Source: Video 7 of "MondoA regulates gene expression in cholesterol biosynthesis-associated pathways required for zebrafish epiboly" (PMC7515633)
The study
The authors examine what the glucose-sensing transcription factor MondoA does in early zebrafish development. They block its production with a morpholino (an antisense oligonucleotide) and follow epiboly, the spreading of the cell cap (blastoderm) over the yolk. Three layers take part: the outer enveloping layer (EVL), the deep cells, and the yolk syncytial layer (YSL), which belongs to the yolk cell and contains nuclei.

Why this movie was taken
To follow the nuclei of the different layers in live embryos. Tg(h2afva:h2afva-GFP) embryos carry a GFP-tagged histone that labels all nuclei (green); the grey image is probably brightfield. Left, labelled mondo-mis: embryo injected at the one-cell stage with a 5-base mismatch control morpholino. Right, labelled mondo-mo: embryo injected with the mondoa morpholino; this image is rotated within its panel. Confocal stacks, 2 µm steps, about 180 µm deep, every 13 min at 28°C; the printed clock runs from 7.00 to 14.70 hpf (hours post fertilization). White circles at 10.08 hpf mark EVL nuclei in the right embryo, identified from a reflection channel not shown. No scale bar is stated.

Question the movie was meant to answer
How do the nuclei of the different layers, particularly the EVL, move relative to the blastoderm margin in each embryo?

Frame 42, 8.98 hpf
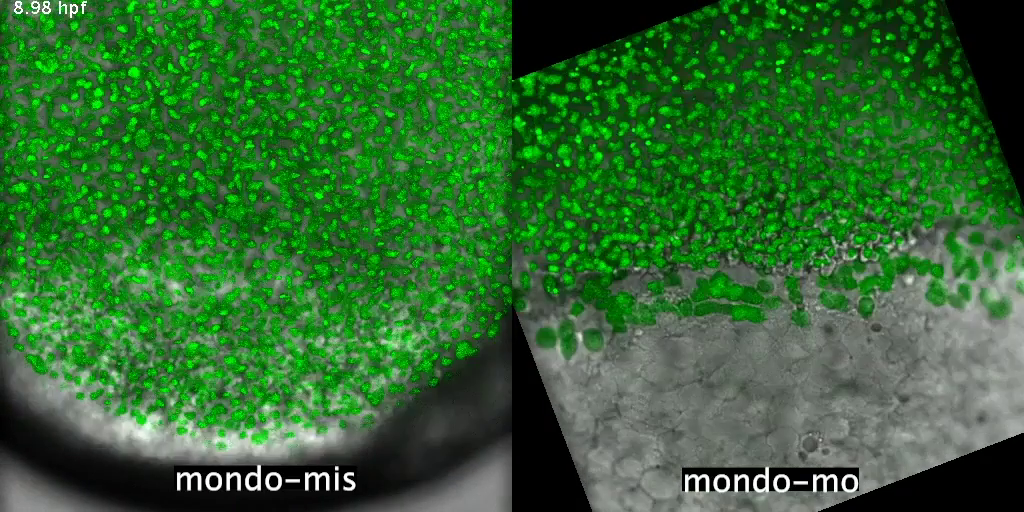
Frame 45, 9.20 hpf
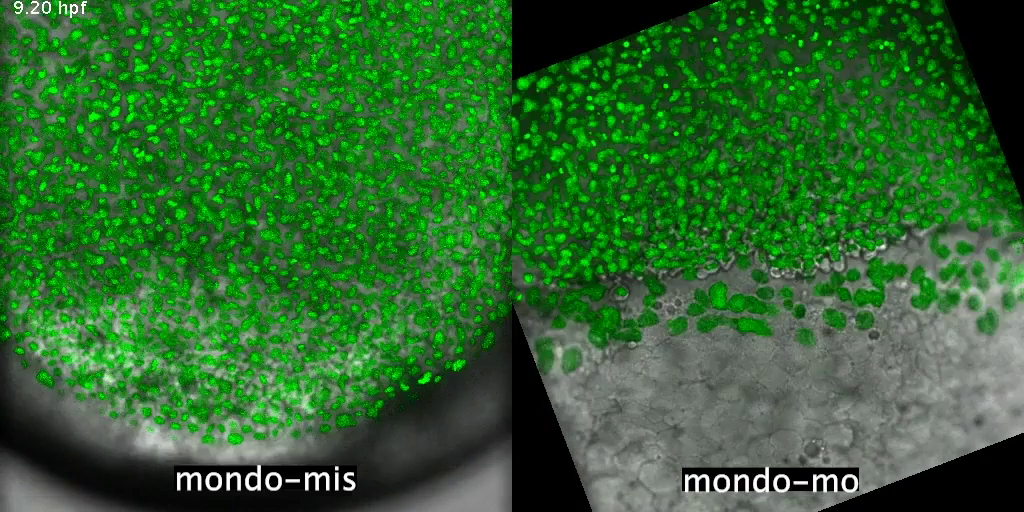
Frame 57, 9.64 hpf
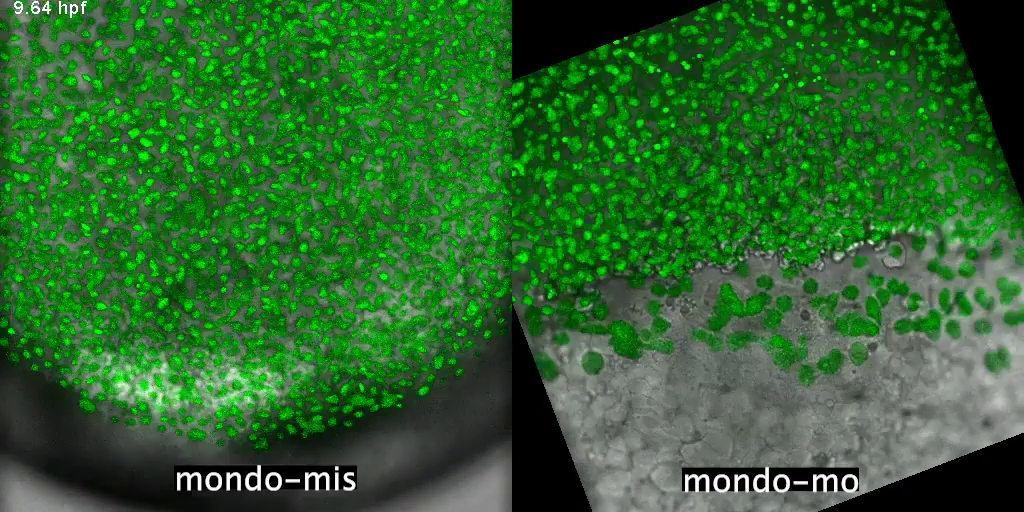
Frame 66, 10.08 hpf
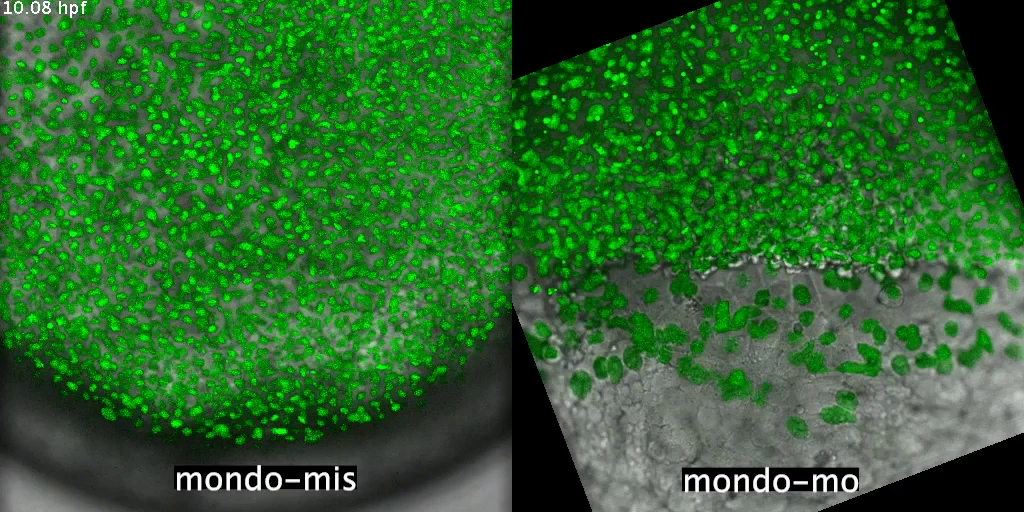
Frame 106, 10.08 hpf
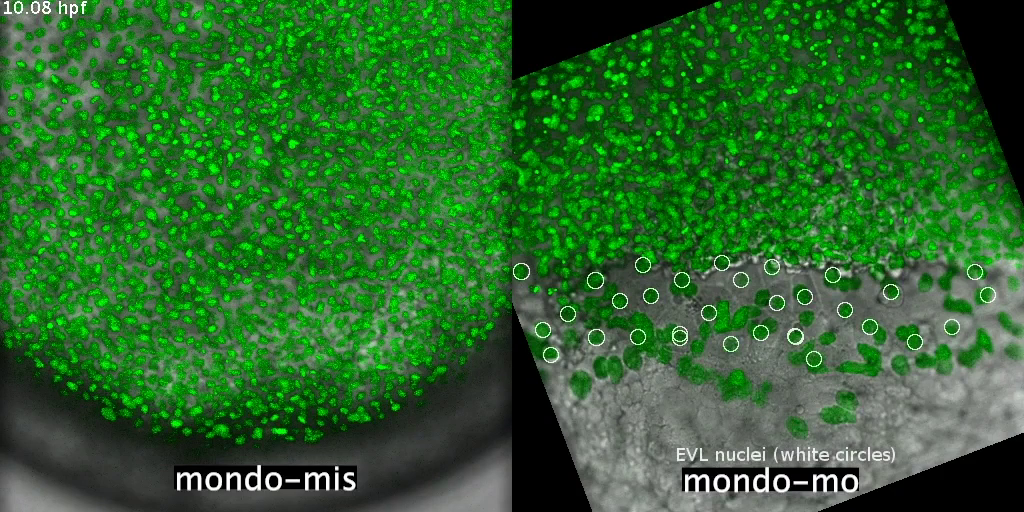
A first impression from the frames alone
Three layers separate in order: deep cells rear, EVL nuclei beyond them, leading YSL nuclei farthest; the gap later stops growing. Seen: from about 8.98 hpf a strip without dense small nuclei opens behind the large nuclei and widens to 10.08 hpf. The authors' circles place EVL nuclei across it. After 10.08 hpf the gap stops widening near the centre and partly closes by 11.40 hpf. Known: a deep-cell lag behind the EVL occurs when adhesion is impaired, for example with E-cadherin loss. Inference: MondoA knockdown slows every layer but impairs deep cells most, so it is not simply a uniform delay. The late catch-up suggests the deep cells keep some ability to spread, or that the EVL/YSL loses its pull first.

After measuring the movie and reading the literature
Deep cells lag in a MondoA-depleted fish embryo
In one zebrafish embryo depleted of MondoA the inner cells fall behind the outer layer and the yolk nuclei, but the authors report this, both filmed control embryos with labelled nuclei pass through a similar gap, and the apparent late catch-up comes just as the embryo falls apart.

Two tests limit this report. Video 7 cannot be stage-matched, because the whole morphant is not in view. And a stage-matched comparison in Video 2 went against the simplest reading, that the morphant merely shows the normal gap late: at similar deep-cell extent its control gap was about 71-121 µm and its morphant gap 7-26 µm.

During epiboly the outer EVL and the YSL spread over the yolk and deep cells follow. The first reader saw deep cells fall behind in the morphant, the gap then stop growing and partly close. The opening is real: 20-33 px at 7.00 hpf, 45-52 at 8.98, 138-168 at 10.08, while the deep margin stood nearly still after 8.54 hpf. Circled EVL nuclei lie inside the gap and uncircled nuclei farthest out. That these are YSL nuclei is inferred, and the order is known at one time point.

The later part is not as described. The front met the panel label, which censors it. A tracked cluster ahead of the margin shows the gap still growing to 11.18 hpf, from about 117 to 157 px. Partial closing is seen in one interval, at 11.40 hpf, when EVL cells are already rounding apart; the next image is loose cells. Timing is seen; that breakdown rather than recovery causes it is inferred, in one embryo.

The claim I keep is that the gap is not specific to the morphant: 2 of 2 nuclear-labelled mismatch controls show it and close it. The uninjected embryo in Video 1 is suggestive but has no layer label. Against generality, cofilin 1 controls are described as coordinated, and Fig. 4A shows a narrow YSL band at an earlier stage. Only 1 of 2 morphants has a clear gap. The morphant gap here is wider (168 against 142 px) and does not close, so some extra effect on layer coupling remains possible.

The inference that deep cells are impaired most is therefore not supported by this movie, though not excluded. The paper reports normal deep-cell speed, delay after YSL-restricted knockdown and disturbed YSL microtubules. No adhesion test was made.

The lag itself is stated in the source paper for this experiment, and related separations are published for cofilin 1, aplnra and dachsous. What is left is a caution about controls and a dying embryo, and an open question about whether YSL nuclei overtake EVL nuclei after 7 hpf.

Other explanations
(1) Specific deep-cell impairment, 20%. For: margin stalls at 8.54-10.08 hpf while nuclei ahead advance; gap wider and longer than the control's. Against: 2 of 2 controls have a gap; the Video 2 morphant has little; normal deep-cell speed and internalisation. No adhesion or E-cadherin test exists here.
(2) YSL nuclei detach and run ahead, 30%. For: farthest nuclei uncircled and clustered; the paper describes break-away. Against: circled EVL nuclei also lie beyond the deep cells; identity known at one time only.
(3) Late recovery of deep-cell spreading, 5%. For: about 20 px advance at 11.40. Against: single interval with EVL breakdown.
(4) Rotation, projection or mounting artefact for the opening, 5%. Against: brightfield edge and nuclei agree. It may explain differences between columns and between movies.

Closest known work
Nearest: PMC7515633 (source, opened): states the same lag for this movie; no time course or stage-matched gap. PMC3008747 (cofilin 1, passages opened): deep cells 2-3 EVL rows behind with a clear gap, blamed on deep-cell adhesion; its controls are described as coordinated. PMC2783034 (aplnra, passages opened): YSL nuclei move ahead of the margin. PMC12132318 (dachsous preprint, passages opened): EVL-deep-cell separation increased in mutants relative to wild type. PMC3744077 listed only, not opened. Left as new: only a qualification, the transient gap in the paper's own controls and the breakdown at the end of this morphant; whether the transient gap is already known in wild type was not settled.

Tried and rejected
Plateau of the automatic front after 10.08 hpf: censored by the label cutoff. The margin detector fails at 11.62 hpf, value unused. 'Simple delay' as a general account: weakened by the Video 2 stage-matched test. In that test threshold 0.7 is unstable (for example 214 and 355 µm jumps), so only 0.4 and 0.55 are used; specks can lower the apparent front, so images were checked. Rim fit gave 441 px at 7.00 but 261 at 10.08 hpf, so no µm conversion for Video 7.

